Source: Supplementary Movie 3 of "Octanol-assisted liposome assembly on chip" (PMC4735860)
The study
The authors build a microfluidic chip in which an inner water phase, wrapped in 1-octanol carrying dissolved lipids, is pinched off by outer water streams into double-emulsion droplets. They test whether this can be used to make cell-sized liposomes. There are no cells; everything is synthetic.

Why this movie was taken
It follows droplets in the chip after they have formed (the related figure sequence starts about 1 min after formation). At this stage a droplet is a water-filled lumen with a pocket of 1-octanol and excess lipid on one side. Lipids are DOPC and DOPG (about 2:1); the methods for the matching figure add 0.1% of the red-fluorescent lipid Liss Rhod PE. The inner water also holds the dye Alexa Fluor 350. Shown in grey; the channel is not stated, probably the fluorescent lipid. The outer fluid contains poloxamer 188 and glycerol. Widefield fluorescence; the image is on the left, and the black right part carries the clock and scale bar. 60 frames, about 0.1 s apart, 0 to 5.9 s. Scale bar 20 µm.

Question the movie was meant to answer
What happens over time to the octanol pocket and the lumen it is attached to?

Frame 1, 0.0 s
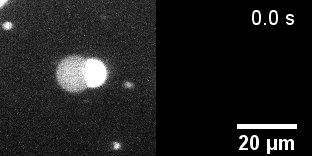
The system is a liposome in the making, with no cell involved: a water lumen once wrapped in lipid-bearing 1-octanol now carries that octanol as a side pocket. DOPC and DOPG coat both octanol-water interfaces. As the solvent drains away, the two monolayers are expected to meet and zip into a bilayer, because direct contact costs less interfacial energy than keeping octanol between them. The balance of tensions, tuned by poloxamer 188 in the outer fluid, sets how far the pocket rounds up and whether it can come off. The movie tests whether it stays, shrinks or detaches, and whether the lumen survives.

At this moment the droplet is partially dewetted. The octanol, which concentrates the lipid dye and saturates the signal, bulges out as a cap about 10 µm across, while the lumen, about 12 µm wide, is already close to spherical. The two still share a broad contact, so separation is incomplete. The lumen's exposed wall is probably already bilayer, but widefield imaging cannot count its leaflets. The lumen shines most at its centre and fades toward an edge with no bright rim, as a dye-filled sphere should and a labelled shell should not, so encapsulated Alexa Fluor 350 probably supplies much of its signal, with some out-of-focus pocket light possible. The small bright bodies nearby are probably stray octanol or lipid droplets.

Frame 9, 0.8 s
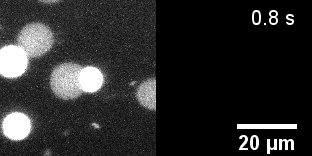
The octanol pocket is continuing to dewet from the lumen. It changes from a broad-based cap into a nearly complete sphere about 9 µm across, and its neck with the lumen narrows as their centres move from about 6 to 7.4 µm apart, while the lumen stays about 12 µm wide. The pair also lengthens slightly, as expected if interfacial tension is pulling octanol out of the contact zone and leaving bilayer behind. If the lumen dents the pocket as one sphere into another, the octanol volume stays the same within roughly 10%, so rounding alone can explain the narrowing, although saturation limits this estimate.

Its neighbours suggest the likely endpoint. A lumen with no large pocket, only small bright specks nearby, passes close by. It turns oval and stays oval after they part, without visible fusion or bursting. That suggests a soft, low-tension membrane, although flow or motion blur could contribute. Large free bright spheres are probably detached octanol. Because the pocketless lumen is similarly grey, pocket glare cannot be the main source of lumen signal, which supports encapsulated dye.

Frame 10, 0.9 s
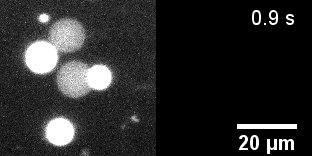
The central droplet keeps dewetting even within this tenth of a second. The centres of pocket and lumen move from about 7.4 to 8.1 µm apart, so their overlap shrinks by roughly a quarter, while the pocket stays about 9 µm across and the lumen about 12 µm wide. A tilt could mimic so small a step, and nothing yet separates the two.

A second droplet carried past it appears to be at a similar or later stage: a 12 µm lumen and an 11 µm octanol sphere travel about 10 µm together and barely overlap. That joint motion suggests they are still joined, perhaps by a narrow neck, so this sphere is probably an attached pocket, not already-detached octanol as my last note may have implied. Overlap in a widefield view cannot prove a physical link.

The isolated octanol sphere moves faster still, and the central droplet much less, consistent with different positions in the channel flow. No fusion occurs as they approach.

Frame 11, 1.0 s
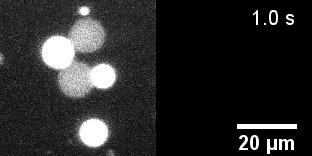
The central droplet's octanol pocket shifts still farther out from its lumen. Their centres move about 0.9 µm more, to roughly 9 µm, and their overlap shrinks again, while the pocket narrows slightly, to just under 9 µm, and the lumen keeps its size. This fits further dewetting at a shrinking contact: a pocket of fixed volume should narrow as it leaves the lumen, whereas a sphere that merely tilts should keep its width. Flow from the passing droplet may be helping by pulling the pocket outward. The width change is near the measurement limit, so tilt remains possible. They still overlap, so detachment is not shown.

The passing lumen and its 11 µm octanol sphere turn by about 10° but keep a centre spacing near 11 µm. This strengthens the idea that they are physically linked, since independent droplets would probably drift apart. That sphere now overlaps the edge of the central lumen, yet neither merges nor bursts. Lipid and poloxamer at the interfaces probably resist fusion, although the two may simply be passing at different depths.

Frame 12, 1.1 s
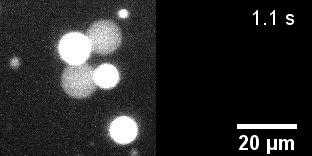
The central droplet shows no clear further dewetting. Lumen and octanol pocket move together by about 1 µm, their centres stay about 9 µm apart and the pocket remains about 8-9 µm wide, so the contact is holding.

The passing pair is being steered around the central lumen. Its octanol sphere moves about 6 µm downstream and veers away from that lumen as it crosses, while its own lumen shifts slightly the other way, turning the pair by roughly another 9°. The sphere and the central lumen stay nearly one summed radius apart, as if one rolls past the other. That favours contact or a thin lubricating water film over passing at very different depths. Neither fuses, nor does the central lumen visibly dent, probably because lipid and poloxamer stabilise both surfaces.

The passing pair's spacing falls slightly, to about 10.5 µm, probably by tilting. Tilt of the central pair could likewise account for part of its outward shift since 0.8 s, though not readily for the slight narrowing of its pocket.

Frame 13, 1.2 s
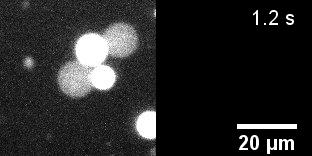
The central droplet's octanol pocket now meets its severest fusion test so far: the passing pair's octanol sphere has moved about 5.5 µm downstream and reached it. Their centres are about 10 µm apart, close to their summed radii, so in projection they just touch. Both keep round outlines with a notch between them, so no coalescence is visible in this frame. Two bare octanol drops would be expected to merge readily once the water film drained, so lipid and poloxamer probably hold that film open, though 0.1 s may be too short for drainage. The bright bridge could be saturated glare, and a depth offset is still possible.

The central lumen and pocket shift together about 1 µm upstream and turn about 5°, while neighbours move downstream. Contact or backflow around the passing pair is probably pushing them. Their spacing stays near 9 µm, so the attachment withstands this disturbance without visible further dewetting. The passing pair turns only about 4° and also stays together.

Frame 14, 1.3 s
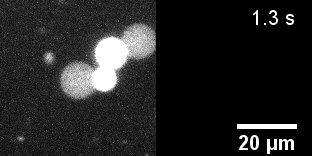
The two octanol bodies still resist merging as the passing droplet's sphere slides across the central pocket. The bridge between them looks wider, about 5 µm, and their centres close to about 9 µm, less than their summed radii. Yet both keep their sizes and round outlines. Once an opening formed, drops this small and fluid would be expected to fuse in milliseconds, so a half-open bridge is unlikely. The sphere is more probably riding partly above or below the pocket, about 4 µm offset in depth if the two touch, with saturated glare filling the notch. That gives depth more weight than my earlier notes did.

The passing sphere advances nearly 7 µm, much like a nearby free speck, so it is not being held. Its lumen follows at a steady 10 µm or so, supporting a link.

The central pair is nudged about 1 µm or less. Its spacing dips to about 8.6 µm, probably tilt or gentle pushing; no further dewetting is evident.

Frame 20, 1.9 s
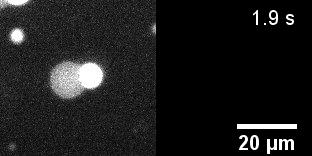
The octanol pocket survives the encounter without merging and stays attached to its lumen. Within 0.1 s a dark gap of almost 2 µm opens between it and the passing octanol sphere. Both are still round and the same size, so the bright bridge was overlap or glare rather than a coalescing neck. The passing lumen and sphere leave together, still apparently linked.

In the central droplet, pocket and lumen centres move closer, from about 8.4 to 7.1 µm by 1.6 s, then hold near 7.2 µm. The pocket widens slightly over the same interval, from about 8.7 µm during the encounter to just over 9 µm, as a fixed volume of octanol would if it settled back onto a broader contact. The contact was therefore probably stretched while the neighbour passed and relaxed once it left, so interfacial tension still favoured some attachment. Tilt toward the viewing axis could bring the centres closer in projection too, but should not widen a sphere. Either way, the outward shift at 1.0 s was not lasting detachment.

The pair also drifts about 3 µm upstream, mostly after the neighbour has gone, so contact is not needed to explain such drift; stage tracking could produce it.

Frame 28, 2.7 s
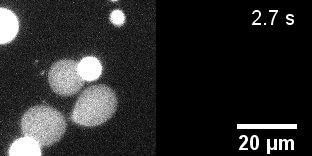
The central octanol pocket remains attached as a pocketless lumen squeezes past, revealing a difference in softness. The passing lumen is slightly oval on arrival, about 15 by 13 µm, flattens toward the central lumen and stretches to about 17 µm by 2.4-2.6 s, then becomes a shorter teardrop. Its long axis swings as it follows the neighbour's curve, so hydrodynamic squeezing probably bends a slack membrane. Motion blur, which I allowed for at 0.8 s, is unlikely to be the main cause, because fast octanol spheres stay round.

The central lumen and the pocket-bearing lumen that follows both remain nearly round. Their octanol may keep the attached membrane tauter, by interfacial tension or by taking up slack, but this is a guess. No fusion or bursting follows the close pass; a dark water gap is visible afterward.

The central pair turns about 10°, its pocket away from the intruder. Spacing climbs from about 7.3 to 8.2 µm, with the last step as the intruder passes, and the pocket narrows slightly, to about 8.7 µm. That pairing suggests dewetting has resumed, although the spacing is still within its earlier range and tilt could contribute.

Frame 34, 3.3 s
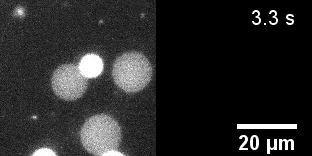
The pocketless lumen recovers from its squeeze, showing that the deformation is reversible. Once clear of the central droplet, its teardrop corner fades over about 0.2-0.3 s and it becomes an almost round, 13 µm body by 3.2-3.3 s. An octanol-coated surface with ordinary oil-water tension should round up in far less than one frame, so this slow recovery suggests a soft, low-tension bilayer, although fading flow stress may set the pace.

The following pocket-bearing lumen also narrows from nearly 15 to about 13.5 µm as it rounds, so my guess that octanol keeps such lumens taut now looks weaker. Its octanol sphere swings roughly 50-60° around the lumen without leaving it, strengthening the case for a physical link.

The central pair turns about 15° in the same sense, probably in shared shear. Its spacing rises again, from about 8.2 to 9.0 µm, and the pocket narrows a little more, to about 8.4 µm. The rise has now run for more than a second, with little back-and-forth, so slow dewetting explains it better than random tilting; a slow, one-way tilt is still possible. The narrowing fits octanol gathering into a freer sphere, so no loss need be assumed.

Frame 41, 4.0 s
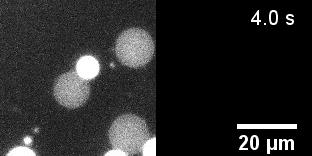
The octanol pocket stays on the central lumen and swings around it at a steady pace, about 18° in 0.7 s, while their centres hold at 8.8-9.1 µm. Pocket and lumen keep their widths of about 8 and 12 µm, so neither further dewetting nor octanol loss is resolvable. The near-constant spacing means this turn involves little change in tilt, and it supports a stable attachment, probably set by a balance of interfacial tensions. The lumen wall is featureless, so the whole pair may be rotating or the pocket may be sliding over a fluid membrane.

The pocket-bearing neighbour's sphere moves about 40° around its own lumen in the same sense, fitting a common shear flow, although that sphere is partly out of view. A second octanol sphere catches up and overlaps that lumen's edge without visible fusion or bursting.

The pocketless lumen remains nearly round at about 13 µm, so its recovery from squeezing was lasting. A lipid or octanol speck passes between the droplets much faster than the lumens move, so the surrounding water is still flowing.

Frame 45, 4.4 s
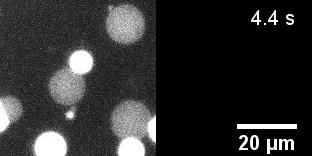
The central octanol pocket keeps its hold on the lumen while shear continues to turn the pair, now more slowly: about 6° in 0.4 s, against 18° in the previous 0.7 s. Pocket and lumen stay about 8 and 12 µm wide, and their centres stay 9.2-9.4 µm apart. That is the upper end of earlier readings, too small a rise to separate from tilt, so further dewetting is possible but not shown.

On the neighbouring lumen, the trailing octanol sphere swings roughly 25° around the surface at a steady 10 µm or so. The partly hidden second sphere moves less, so the two are probably not turning as one rigid body. At least one may be unattached or sliding over a fluid interface.

Small lipid or octanol specks reach the central lumen's edge without visibly merging with it. The leading speck lags and its companion closes in, as expected where the lumen obstructs the flow.

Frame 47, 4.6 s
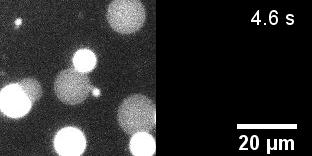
The central octanol pocket stays on its lumen with no resolvable further dewetting. Both keep their sizes and the spacing holds near 9.5 µm, the upper end of the earlier range. The pair turns by only about 4°, close to measurement error.

A lipid or octanol speck sweeps about 70° around the central lumen in 0.2 s, while the lumen moves less than 2 µm. The speck follows the curved wall within about 2-3 µm, so flow is probably steering it around an obstacle. A dim link now joins speck and lumen, but it may be the faint companion seen earlier, so adhesion is not shown. The wall shows no clear rupture or uptake of the speck.

A newly arrived droplet carries an 11 µm octanol sphere that covers much of a smaller, roughly 9 µm lumen. The two advance nearly 9 µm together with centres about 5 µm apart, suggesting a link. The heavy overlap could mean earlier dewetting or a pair tilted toward the viewing axis.

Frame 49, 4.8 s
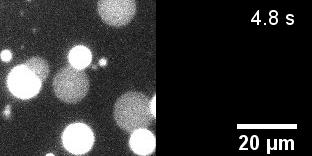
The central octanol pocket stays attached to its lumen, with its contact still creeping narrower: their centres edge from about 9.5 to 9.7 µm, both keep their sizes, and the pair turns only about 6°. This step alone is close to measurement error, but it continues the one-way rise from about 7.2 µm at 1.9 s, which argues for slow dewetting more than for a settled balance of interfacial tensions.

The speck that had swept along the lumen wall now leaves it, moving to about 7 µm from the edge in 0.2 s. Its dim companion also comes off, trailing by about 3 µm and passing close to the pocket without visibly joining it. The apparent link at 4.6 s was therefore probably this companion, not adhesion, and the poloxamer-covered surfaces probably remain non-sticky.

The newcomer's octanol sphere and small lumen advance about 7 µm together and turn roughly 10°, with spacing still 5-6 µm, strengthening the case for a link. Their lumen passes the central one across a water gap of about 2 µm, and neither visibly deforms.

Several droplets step together by 1.5-2 µm in the last 0.1 s, supporting stage tracking or a shared flow pulse over contact forces.

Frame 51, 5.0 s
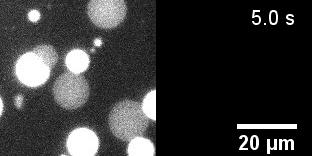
The octanol pocket is still attached, but its contact with the lumen now looks narrower than at any earlier point. Their centres reach about 10.2 µm, the highest spacing yet and equal to the summed radii, while both keep their sizes. Tilt can only shorten this projected distance, so the true spacing is at least this large, within a few tenths of a µm of measurement error. If both are spheres, the junction is probably under 3 µm across. The pair could still be lying flatter than before, but the steady rise over the past three seconds favours continuing dewetting.

The pair turns about 5°. Octanol spheres beside the neighbouring lumen swing the same way, about 7° and roughly 20°, fitting shared shear but not rigid joint rotation.

The newcomer's octanol and lumen advance 5 µm with steady spacing, passing the central pocket across a water gap without fusing. The departing speck and its companion stay about 3 µm apart while turning, so they may be tethered to each other.

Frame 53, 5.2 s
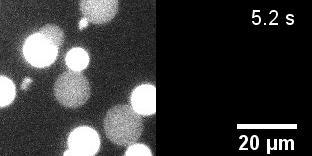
The central droplet holds its octanol pocket while the outer flow carries others past. Pocket and lumen keep widths of about 8 and 12 µm, with centres near 10 µm apart. That matches their summed radii and persists, so a narrow junction, possibly reached by slow dewetting since the start, now looks more likely than a momentary tilt. No dark water gap opens, so detachment is not shown.

On the neighbouring lumen, one octanol sphere swings about 20° around the surface while the other barely turns, strengthening the case that they do not rotate as one rigid body; the lumen itself shifts about 2 µm the opposite way, probably displaced by the moving sphere.

The newcomer's sphere passes within about 3 µm of the central pocket without merging. The speck catches the slower pocketless lumen and touches or overlaps its edge, without visible rupture or uptake. A dim, elongated body tumbles nearby; it is probably a lipid aggregate or linked particles, since a free octanol drop would round up.

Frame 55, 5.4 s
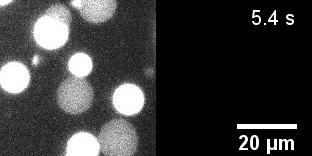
One octanol sphere separates from the neighbouring lumen while the central droplet keeps its pocket. After swinging roughly 25° around that lumen, the sphere moves away: their centres go from about 11 to 13 µm, beyond the summed radii, with most of the change in the last 0.1 s, and a dark water gap of about 1 µm opens. Tilt cannot make such a gap. Both stay round and keep their size, and the lumen survives. This may be a pocket detaching, but it is more probably a free sphere sliding past, since two octanol spheres bordered this lumen and did not turn together. Either way, my repeated reading of joint swinging as evidence for a link was too generous.

The displaced lumen now meets another octanol sphere without visible fusion. The central pocket and lumen creep from about 10.3 to 10.7 µm apart, slightly beyond their summed radii of about 10.1 µm, with no resolvable dark gap. Their junction is therefore at its limit: either a very thin neck or a water gap finer than the blur. The speck rolls about 45° along the pocketless lumen's edge without visible uptake, held by flow or weak adhesion.

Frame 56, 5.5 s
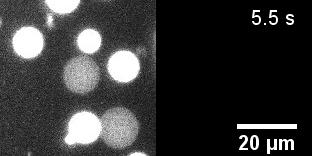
The octanol pocket now appears to come off, leaving the lumen intact as a likely liposome. Their centres step from about 10.7 to 11.9 µm, well beyond the summed radii, leaving a gap of about 1.5 µm. The haze across it is no brighter than the blurred edges of two separate bodies would give. Tilt can only shorten this distance, so it cannot create the gap, although a thin lipid tether could go unseen and only one frame shows the gap. The lumen stays round at about 12 µm and keeps its signal, so no rupture or leakage is visible. The wall probably sealed as the last contact shrank.

Lumen and pocket lurch about 7 and 8.5 µm in this 0.1 s, while nearby octanol spheres advance about 11-12 µm the same way; a stage shift may add to the common motion but cannot open the gap. The contact had already thinned to its limit before this surge, so slow dewetting did most of the work and the flow probably only broke what remained. In a related hexanol-oil system the last step likewise needs mechanical force and occurs easily only once the pocket has rounded up (PMC13014223). The stable tension balance I proposed earlier was therefore probably slow, incomplete dewetting.

The neighbour's departing sphere is now about 20 µm from its former lumen, confirming that separation.

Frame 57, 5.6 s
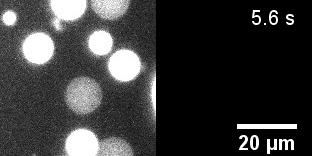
The octanol pocket is now clearly free, leaving its former lumen as an intact, probable liposome. The water gap widens from about 1.5 µm to roughly 8.5 µm in 0.1 s. The two bodies also take different directions: the lumen travels about 7 µm, whereas the pocket moves about 4 µm mostly sideways, so a shared stage shift cannot explain the separation. No tether is visible, although a fine lipid thread could be too dim to see. The lumen stays round at about 12 µm and keeps its signal, as expected if its wall sealed at the detachment site.

The other two lumens also move about 6-10 µm in that direction, while the octanol spheres move only 0-6 µm. Light octanol probably sits higher in the channel and meets different flow, which could carry it apart from the lumen once their junction breaks; in another chip, layered counter-flows pull light oil pockets and heavier liposomes apart in just this way (PMC13014223). A much larger, octanol-bright body also begins to enter the view. By displacing water it may contribute to the disturbance, but its role is not shown.

The freed pocket keeps its 8 µm width and comes within about 2 µm of another octanol sphere without merging. The lower lumen and its sphere remain in contact while turning, so a link there is still possible.

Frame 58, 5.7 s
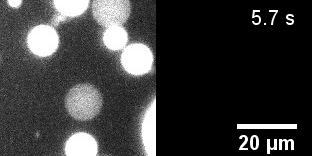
The freed lumen stays whole, behaving as a separate, probable liposome, while its former octanol pocket is carried away. The gap grows from about 8.5 to 14 µm, too far for any tether short of a very long, invisible lipid thread. The lumen keeps its 12 µm round shape and its signal, so no leak or rupture is visible 0.2 s after separation.

The pocket moves about 5 µm, partly against the 2 µm drift of its lumen. Most upper octanol spheres also move opposite to the two lumens still in view. This supports light octanol riding at a different height in the flow, probably by buoyancy, though the lowest sphere is an exception. The large octanol-bright body pushes farther into view; its curved edge fits a sphere roughly 30 µm across, much bigger than any pocket here. It may be an octanol drop built up by mergers or one formed large at the start, so resistance to fusion need not hold everywhere in the chip.

The pocket now overlaps another lumen's edge by about 1 µm and nearly touches an octanol sphere, yet all stay round. Having just watched it arrive, we know such overlap can be a passing encounter rather than an original attachment. The lower lumen has left the view, so its link to the sphere cannot be tested.

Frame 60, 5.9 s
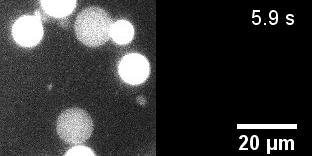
The freed lumen survives to the end of the movie as a probable liposome: 0.4 s after the pocket first came off, it is still round, about 12 µm wide, with no visible loss of signal. If that signal is mostly encapsulated dye, as its centre-bright glow suggests, the contents were retained as well as the shape. It travels about 8 µm, widening the gap to its former pocket to roughly 25 µm, and ends almost touching another octanol sphere without visible fusion. The large octanol-bright body has left the view, having moved the same way as the lumen.

The pocket swings about 70° around the other lumen in 0.2 s, with their centres a steady 9.5 µm apart, about 1 µm of overlap. We watched this pocket arrive, so orbiting, constant spacing and slight overlap do not prove an original attachment; several links I inferred for passing pairs are therefore uncertain. Flow or weak adhesion could hold it there. It leaves its neighbouring octanol sphere across a new 3 µm gap, still unmerged.

Overall, the pocket rounded up, probably had its contact stretched and relaxed once, narrowed that contact slowly for almost four seconds, then detached during a surge, with no resolvable octanol loss. Whether the wall is a single, solvent-free bilayer cannot be told here.

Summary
This synthetic system makes liposomes by dewetting. A water lumen wrapped in lipid-bearing octanol pushes the solvent into a side pocket, because contact between the two lipid monolayers is expected to cost less energy than keeping octanol between them. The contact then shrinks until the pocket can leave.

At 0.0 s the octanol is a broad cap on a 12 µm lumen, with centres about 6 µm apart. By 0.8 s it is a nearly complete sphere about 9 µm across. The spacing reaches about 9 µm at 1.0-1.2 s while a neighbour passes, then falls back to about 7.1 µm by 1.6 s. From then it rises almost without reversal, to about 9 µm at 3.3 s, 10.2 µm at 5.0 s and 10.7 µm at 5.4 s, slightly beyond the summed radii. A gap of about 1.5 µm first appears at 5.5 s, as nearby droplets lurch together, and is about 8.5 µm wide at 5.6 s. The lumen remains round and keeps its signal to 5.9 s, while its former pocket meets another lumen.

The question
The octanol pocket rounds up, slowly narrows its contact with the lumen and then comes off, and the lumen survives as a probable liposome. The movie answers the question well for this one droplet. Rounding (0.0-0.8 s), late narrow contact (5.0-5.4 s), separation (5.5-5.6 s) and lumen survival (to 5.9 s) are well shown. The droplet is followed through large jumps between frames, though the pocket's unusually small size helps identify it.

The one-way rise from 1.6 to 5.4 s is best explained by slow dewetting: the pocket also narrows from about 9 to 8.4 µm, as a fixed volume should when it leaves the lumen and a tilting sphere should not. A slow tilt may still contribute. Estimated octanol volume stays constant within roughly 10-15%, but saturation limits that estimate. The lumen's centre-bright glow suggests encapsulated dye, so its steady signal probably means contents were kept, though the channel is not stated. Survival is followed for only 0.4 s, and a single, solvent-free bilayer is not demonstrated.

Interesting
First, detachment coincides with a flow surge, but the contact had already thinned to its limit. As it breaks, lumens and most octanol spheres move in different directions. In a related hexanol-oil system dewetting alone does not finish the separation, and layered counter-flows pull light oil and heavier liposomes apart (PMC13014223). Octanol-assisted liposomes are likewise thought to lose their pockets through surface tension plus shear (PMC7322398). Confidence that flow made the final break is moderate to low, since this is one event. Compare detachment times in stopped flow and at controlled flow rates, counting many droplets.

Second, the freed pocket circles another lumen with slight overlap (5.7-5.9 s), and octanol spheres repeatedly pass without merging. The surfaces may adhere weakly yet resist fusion through lipid and poloxamer. The lack of visible fusion is fairly certain; true contact is not, because depth is unknown, and a roughly 30 µm octanol-bright body at 5.6-5.8 s hints that merging may happen elsewhere. Confocal imaging, varied poloxamer and holding pairs together with optical tweezers would test this.

Third, a pocketless lumen stretches while passing its neighbour (2.4-2.6 s) and rounds again by about 3.3 s, suggesting a soft, low-tension membrane. The reversible deformation is clear; its cause is moderately certain. Micropipette aspiration or calibrated flow could measure tension, and a pore-forming protein such as α-haemolysin could test whether the wall is one bilayer.

